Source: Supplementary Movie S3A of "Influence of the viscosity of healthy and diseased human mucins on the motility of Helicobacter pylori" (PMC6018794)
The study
The authors measure the microrheology of mucins purified from human stomach (surface, gland and one tumor sample) and track Helicobacter pylori in them, comparing strain J99 wild type with a mutant lacking the adhesins BabA and SabA. Culture broth and pig gastric mucin serve as comparison media.

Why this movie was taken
It is the sample video of J99 wild type in the reference medium, Brucella broth (BB10), with no mucin added. Liquid-cultured bacteria were added to 10% by volume, and the sample was sealed between slide and coverslip and imaged at mid-plane at room temperature. The paper's table lists a 45 min incubation for broth; the movie itself does not state it. Single grey panel, phase contrast, 40x objective, no fluorescent marker. About 33 frames per second; the printed clock runs from 0.03 to 8.25 s. Scale bar 15 µm. The paper does not identify individual objects, such as the bright spots and rings.

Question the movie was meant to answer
How do wild-type J99 bacteria behave in plain broth, in terms of whether, how fast and along what paths they move?

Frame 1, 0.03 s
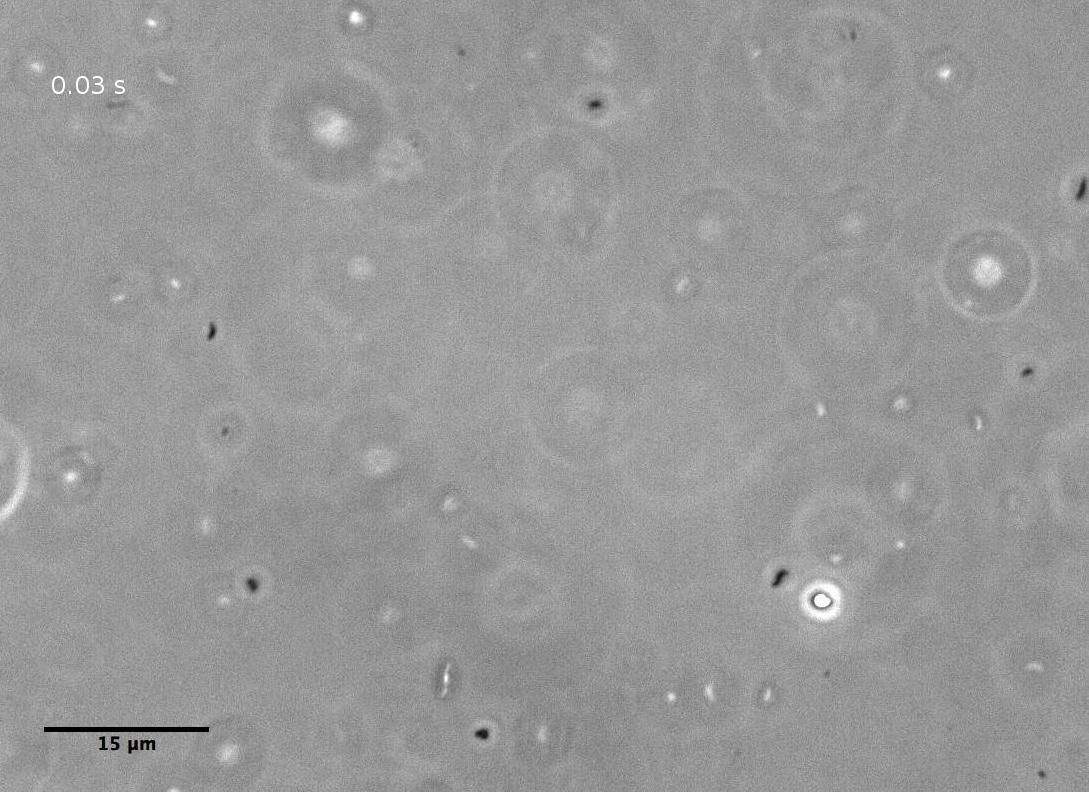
The system is a suspension of wild-type *Helicobacter pylori* J99, a curved to helical rod that colonises the stomach's mucus layer. As known from other work, each cell carries a few sheathed flagella, usually at one pole. Ion-driven rotary motors turn this bundle, the body counter-rotates, and the cell swims in runs broken by reversals or abrupt turns. Broth is thin and contains no mucin, so BabA and SabA have no mucin glycans to bind and there is no gel to resist the cells. This movie should therefore show the motors' baseline output, limited mainly by viscous drag, Brownian reorientation and the energy state of each cell, with room temperature probably lowering speed.

At 0.03 s the bacteria are dispersed singly rather than clumped. In-focus cells are dense, phase-dark bodies roughly 1–2.5 µm long; one near a refractile round body looks bent, consistent with a short helix, while shorter ones are probably rods seen tilted or end-on. Many pale spots and rings are probably cells or particles above or below the focal plane, so the suspension fills the depth. The refractile body could be a coccoid cell or debris. Flagella are not resolved, and one frame cannot separate swimmers from drifting cells.

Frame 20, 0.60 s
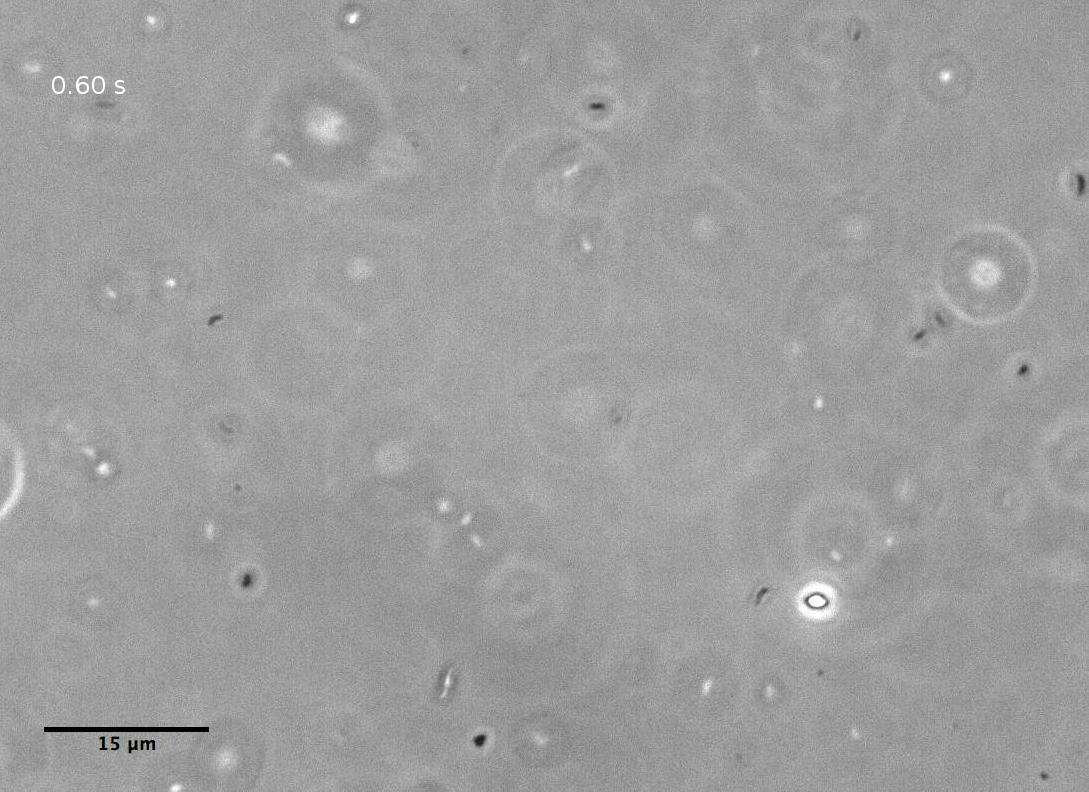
Part of the population is powered by its flagella, while other cells barely translate. One curved cell near the large haloed object at upper left glides about 13 µm along a nearly straight path, roughly 23 µm/s. A cell left of the large ringed body at right covers about 5–6 µm (9–10 µm/s) while its neighbour covers about 10 µm, their paths converging. Swimmers head in different directions while the refractile body shifts only about 0.4 µm, so bulk flow cannot explain this motion.

The converging pair turn from bright to dark and then faint, so they are probably swimming through the focal plane; this supports bright spots being out-of-plane cells and makes the in-plane speeds underestimates.

The bent cell beside the refractile body moves about 2 µm as its outline changes, probably by slow swimming with body rotation. Several dark cells shift 1 µm or less. With no mucin to bind, these differences probably reflect motor activity, pausing or flagellar condition. The swimmers followed here show no clear reversal.

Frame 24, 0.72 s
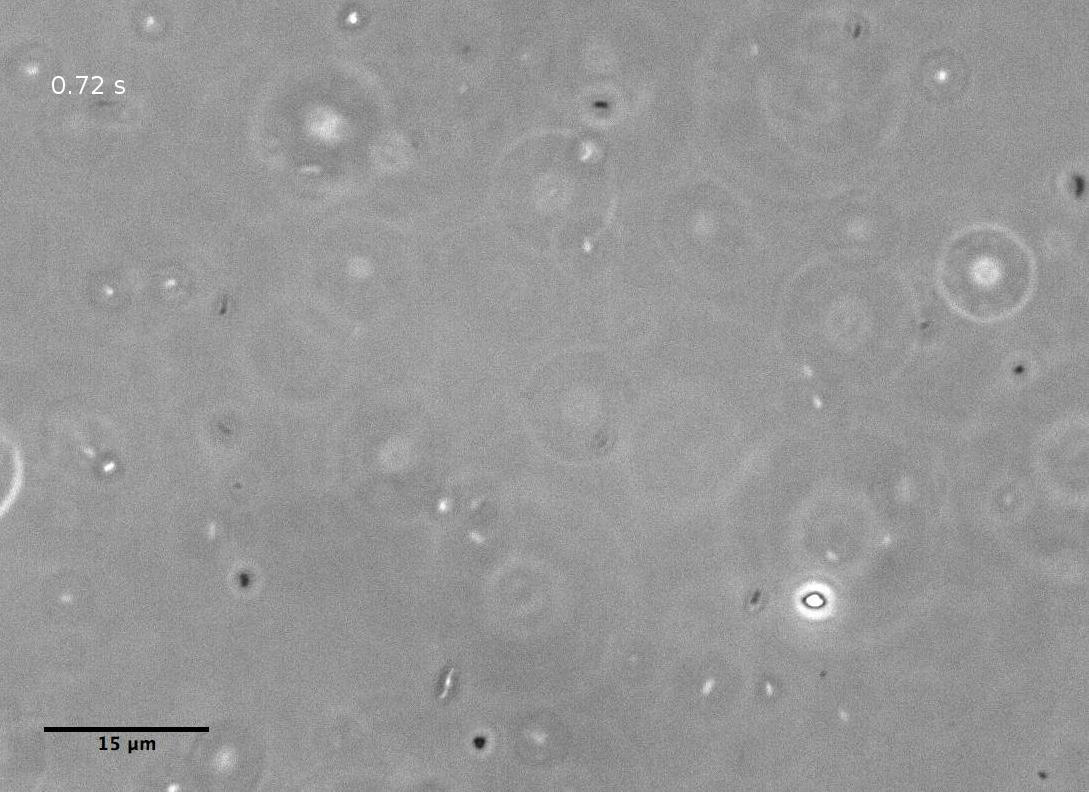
Several flagellated cells keep running at steady motor output, while other cells stay nearly in place. The cell beside the large haloed object at upper left advances about 2.8 µm in 0.12 s, again roughly 23 µm/s, as its body swings into line with a gently bending path. At least three others, heading in different directions, cover 2–3 µm each, about 20 µm/s, against roughly 0.2 µm for the refractile body. Fast swimming is therefore not one exceptional cell.

A curved dark cell left of centre, which had hardly travelled before, now advances about 1.2–1.6 µm (10–13 µm/s) while its long axis swings from nearly horizontal to nearly vertical. It has probably begun a run, with the swing reflecting reorientation, body roll or tilt.

The converging pair show no sign of sticking: one shortens to a dot within about 0.03 s, probably pitching end-on, while the other fades, probably leaving focus. The bent cell beside the refractile body shifts only about 0.6 µm as its outline changes, again near 5 µm/s, so it is probably a slow swimmer.

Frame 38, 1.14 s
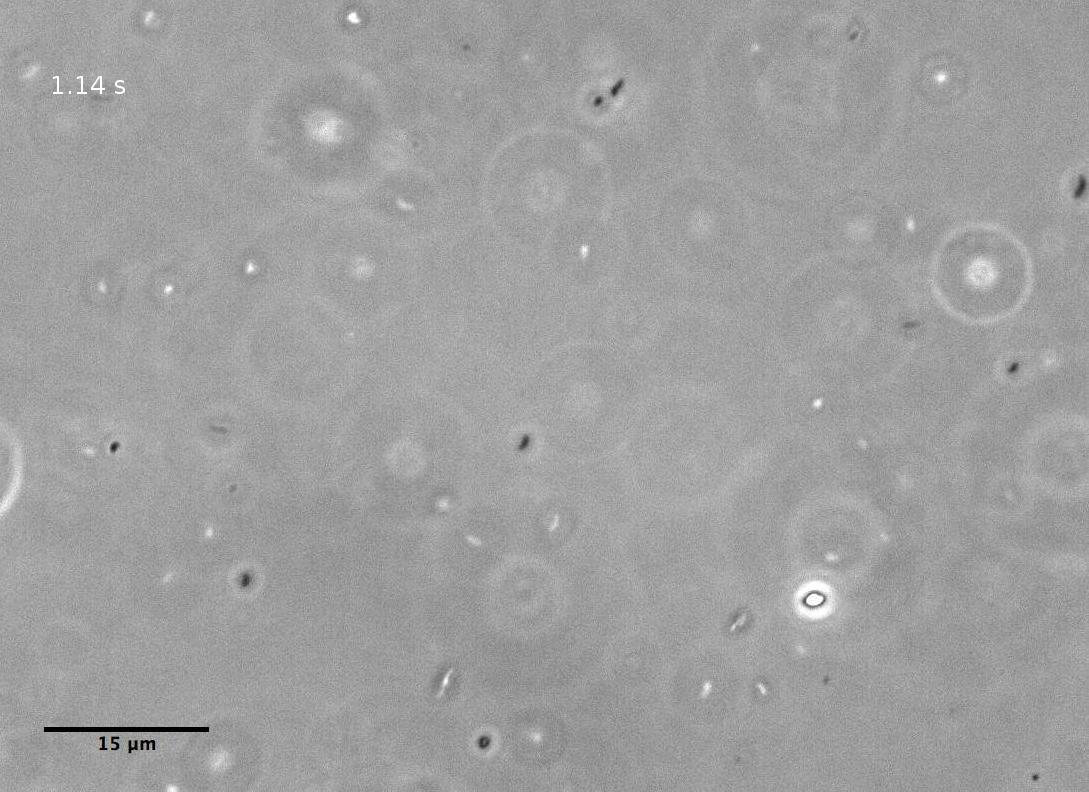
Flagellar propulsion stays steady in most runners, but one swimmer pauses. Left of the large ringed body, the slower of the converging pair loses its 9 µm/s upward motion at about 0.78 s: its end-on dot fades, and a rod appears at the same spot lying across the old heading, with little travel afterward. This is probably a pitch followed by a pause, assuming it is the same cell. The curved cell left of centre does the opposite, now running upward at about 10 µm/s.

The cell near the haloed object at upper left covers another 9 µm, still about 22 µm/s. Near mid-field, two cells run past each other in nearly opposite directions at roughly 20 and 17 µm/s, further evidence against bulk flow.

Near the top, one cell swims within about a micron of a nearly stationary cell and continues at about 15 µm/s. Right of centre, another passes an unmoving bright cell at about 20 µm/s. Neither pair stays together, although this cannot isolate the adhesins' role.

The bent cell beside the refractile body advances about 2.8 µm, roughly 7 µm/s. Speeds thus form a range, and no clear reversal is seen.

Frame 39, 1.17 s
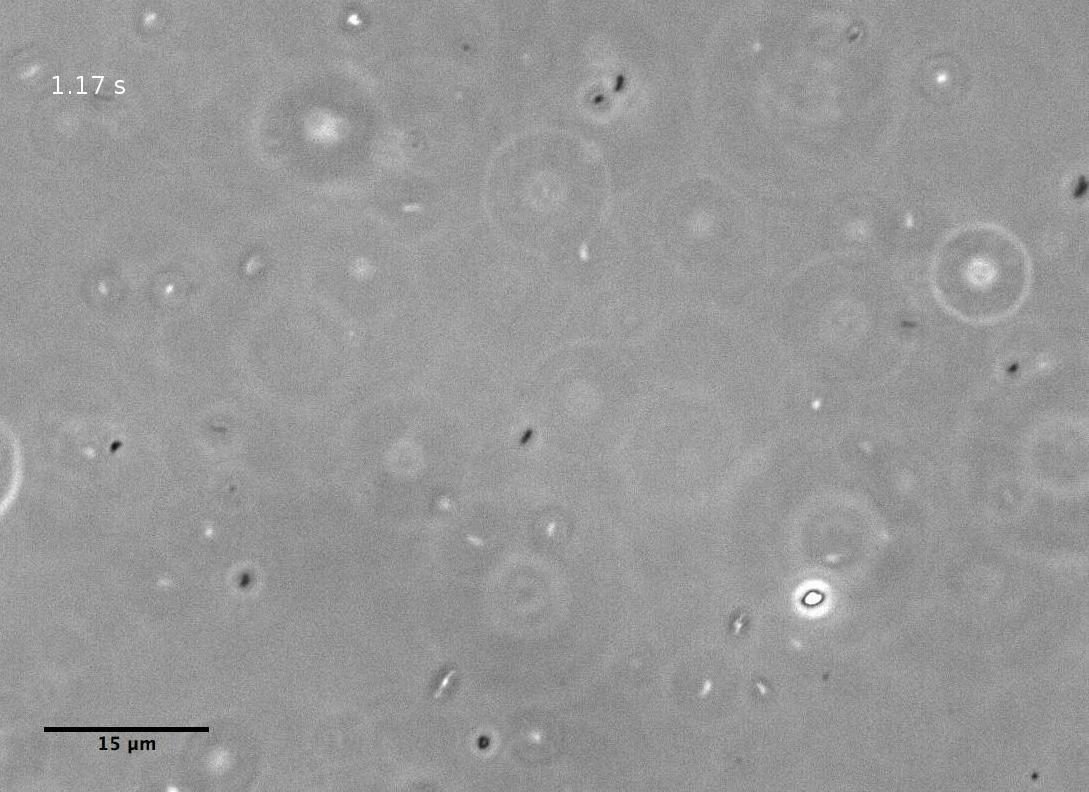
Over this single 0.03 s step the runners keep swimming without a visible change of state. The dark cell at mid-field advances about 0.7 µm along its long axis, and the bright cell below the haloed object at upper left about 0.6 µm. Both are close to 20 µm/s, while the refractile body shifts only about 0.1 µm. At the top, the swimmer moves another 0.4–0.5 µm away from its nearly stationary neighbour, which supports a passing encounter without sticking.

Body outlines change faster than positions. The cell below the haloed object goes from slanted to nearly horizontal, and another to its left goes from a compact bright dot to a paler, longer shape while moving only about 0.4 µm. This is probably a helical body rolling or wobbling against its flagellar bundle, although tilt or defocus could contribute. In other work *H. pylori* bodies turn many times per second, so consecutive frames can catch quite different roll angles. Single-frame outline changes alone are therefore weak evidence for reorientation.

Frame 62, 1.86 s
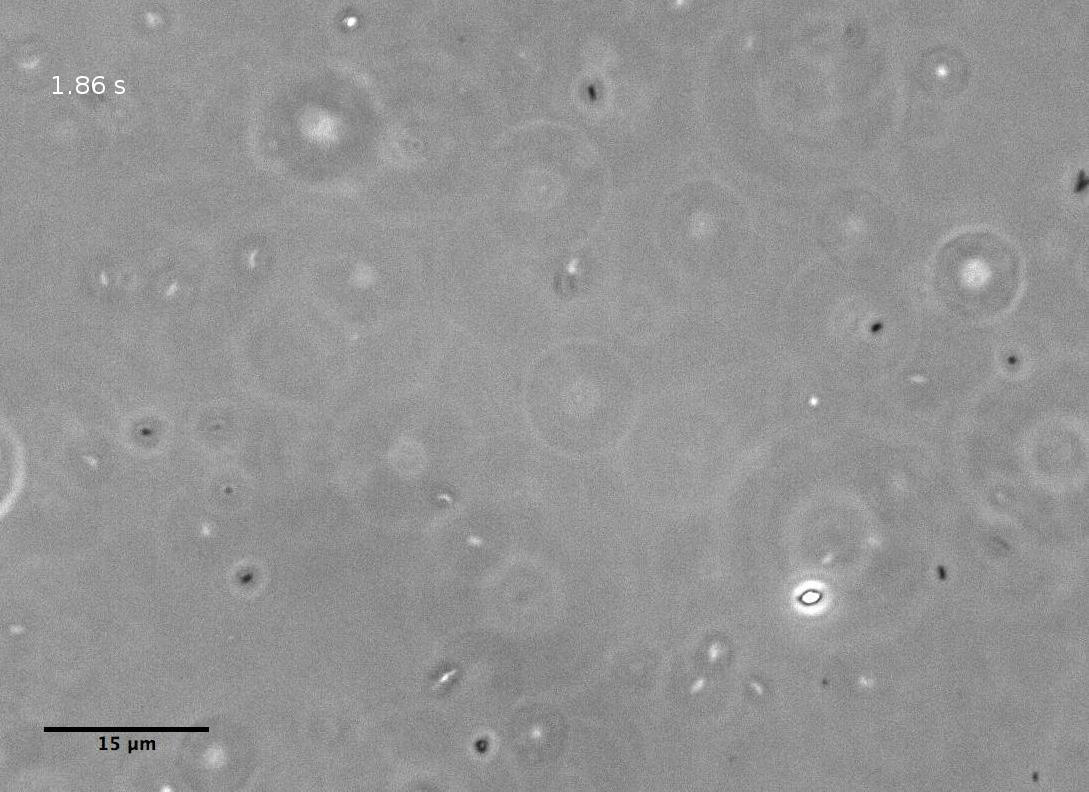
One swimmer now reverses while the fast runners keep steady thrust. The curved cell left of centre swims upward at about 10 µm/s until about 1.47 s, then within a frame or two moves back down, covering about 2 µm at roughly 5 µm/s by 1.86 s, with no turn of its body through 180°. A motor switch is the likeliest cause. In other work *H. pylori* swims about 1.5 times faster as a pusher than as a puller [PMC7834020], so the slower return fits a puller leg, though depth travel could contribute.

The dark mid-field cell travels about 14 µm (21 µm/s) and pales. The cell from below the haloed object covers about 13 µm in 0.57 s (23 µm/s), until its image meets that of a nearly stationary cell. The dark runner also arrives there; depth and overlap prevent judging contact.

At right, a bright cell rounds a nearly stationary dark one at about 18 µm/s, its heading bending by some 45° without a stop. Slow swimming is also active: the bent cell advances about 3.3 µm and a dark cell at far left 3 µm, both at 4–5 µm/s against slight drift.

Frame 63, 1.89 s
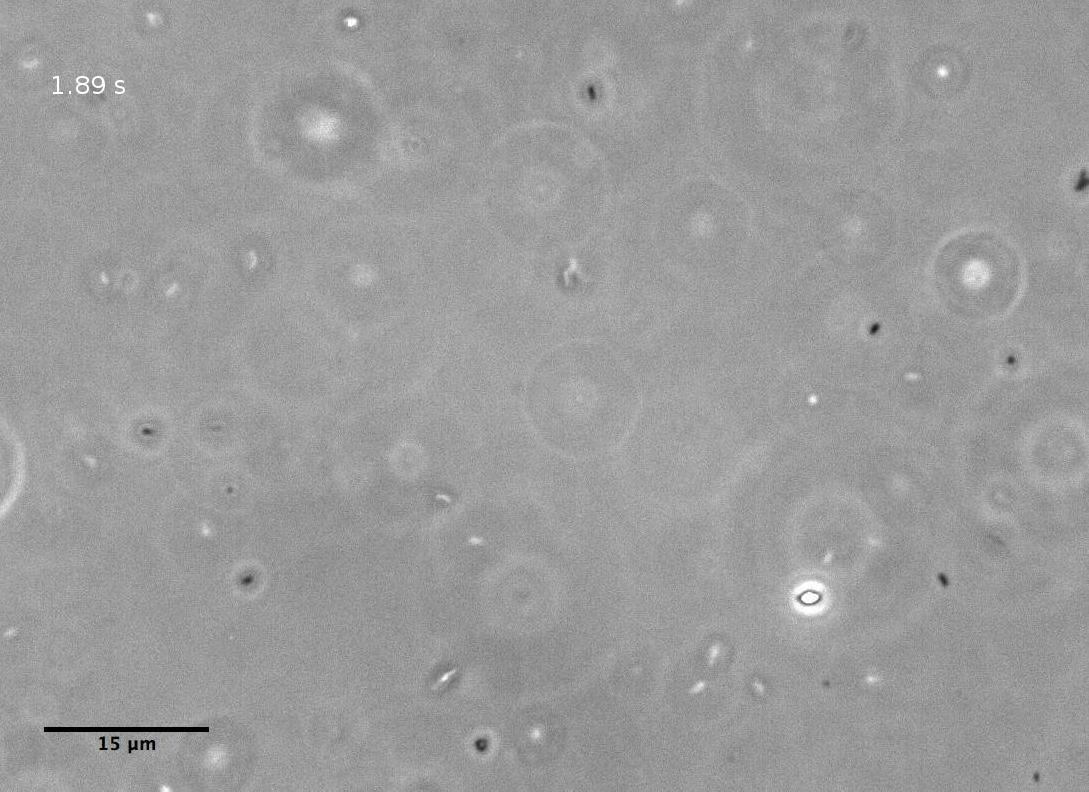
Flagellar thrust in the runners is unchanged over this single 0.03 s step. The dark cell to the right of the refractile body moves about 0.6–0.7 µm, and a bright cell above it covers a similar distance on a different heading. Both are swimming near 20 µm/s, while the refractile body shifts 0.1 µm or less.

Body orientation again changes without matching travel. The dark cell above that bright runner moves only about 0.2 µm while its apparent long axis steepens by roughly 20–25°. The dark runner's own outline also tilts, although its displacement stays nearly straight down its earlier axis. Rolling or wobbling of a curved body probably explains both, so neither is good evidence for a turn.

Where the two runners met a nearly stationary cell near mid-field, the combined image becomes forked. It remains unclear whether these cells touch or simply overlap in depth, so binding cannot be inferred.

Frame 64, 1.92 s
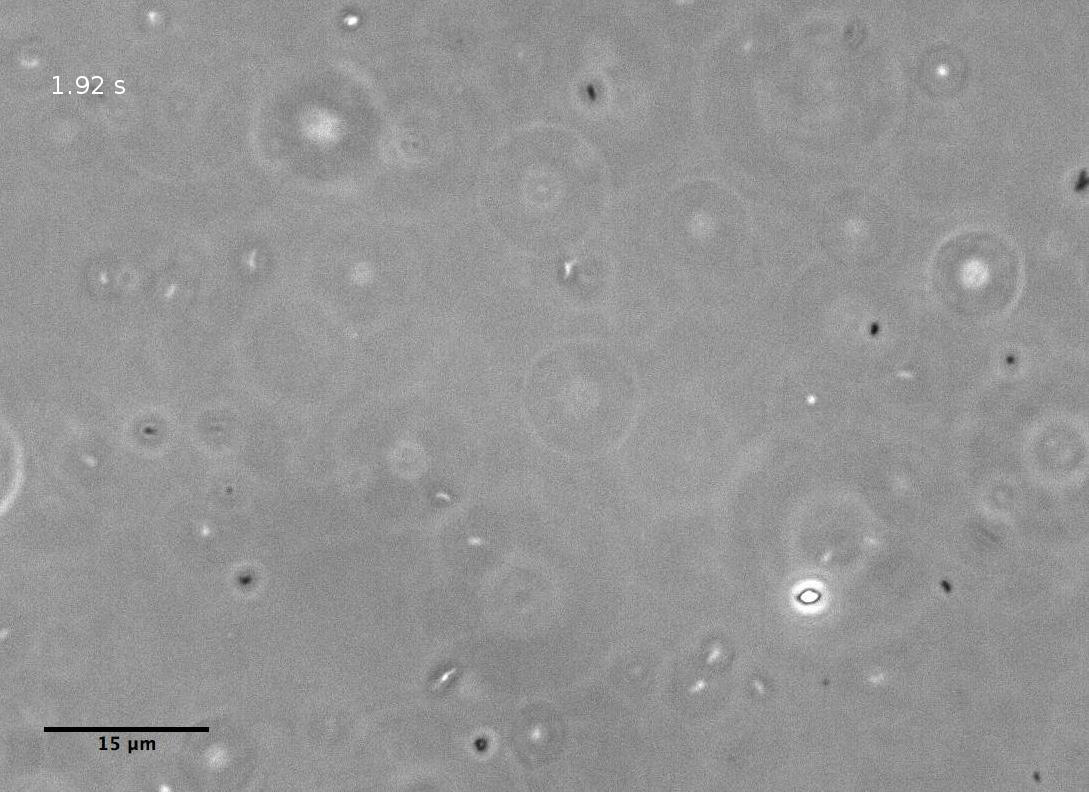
Flagellar thrust in the runners continues unchanged over another 0.03 s step. The dark runner right of the refractile body and the bright runner above it each advance about 0.6–0.7 µm, still near 20 µm/s. A cell at the far left edge covers about 0.6 µm as it leaves the field, and one below and right of the refractile body about 0.5 µm the opposite way. Their headings differ while the refractile body shifts only about 0.1 µm, so each cell is propelling itself.

The slow dark cell above the bright runner steepens again, now almost upright, with little travel. Two successive turns in the same sense make a slow pivot or tilt possible, though body roll is not excluded.

At the mid-field meeting, the dark part of the forked image is largely lost, leaving a bright forked shape with a dark margin and a faint ring beside it. The dark runner has probably turned bright by changing depth while still overlapping the cell it met, and the ring is probably the other runner. The overlap gives no evidence of adhesion.

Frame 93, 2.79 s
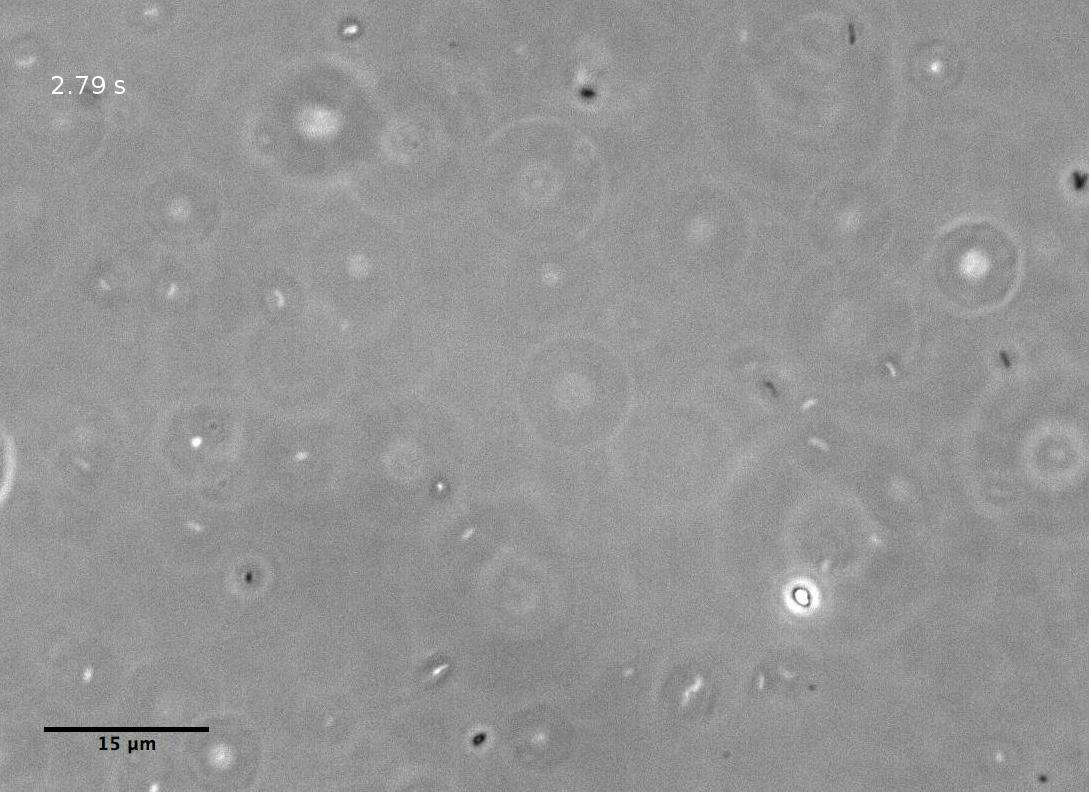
Two runners pass through the mid-field meeting and keep swimming, while a third run is interrupted. At mid-field, one cell leaves upward as a bright rod at about 21 µm/s and later passes the near-stationary dark cell near the top. The other covers nearly 20 µm down and right at about 22 µm/s, changing from a faint ring to a dark rod as it probably nears focus. The cell they met shifts only 1–2 µm, so no lasting adhesion follows.

Below the refractile body, a bright runner moving leftward at 18–19 µm/s stops near 2.6 s, about 1.5–2 µm short of a drifting cell, and recoils by roughly 1 µm as its image fades and returns. A motor pause, a switch or a pitch along the optical axis could do this; contact is not resolved.

To its left, the slow bent cell overtakes another drifting cell and their images join; contact and overlap are indistinguishable.

The reversed curved cell goes on away from its turning point at nearly 5 µm/s. The dark cell that had turned upright also swims, about 4 µm at roughly 5 µm/s.

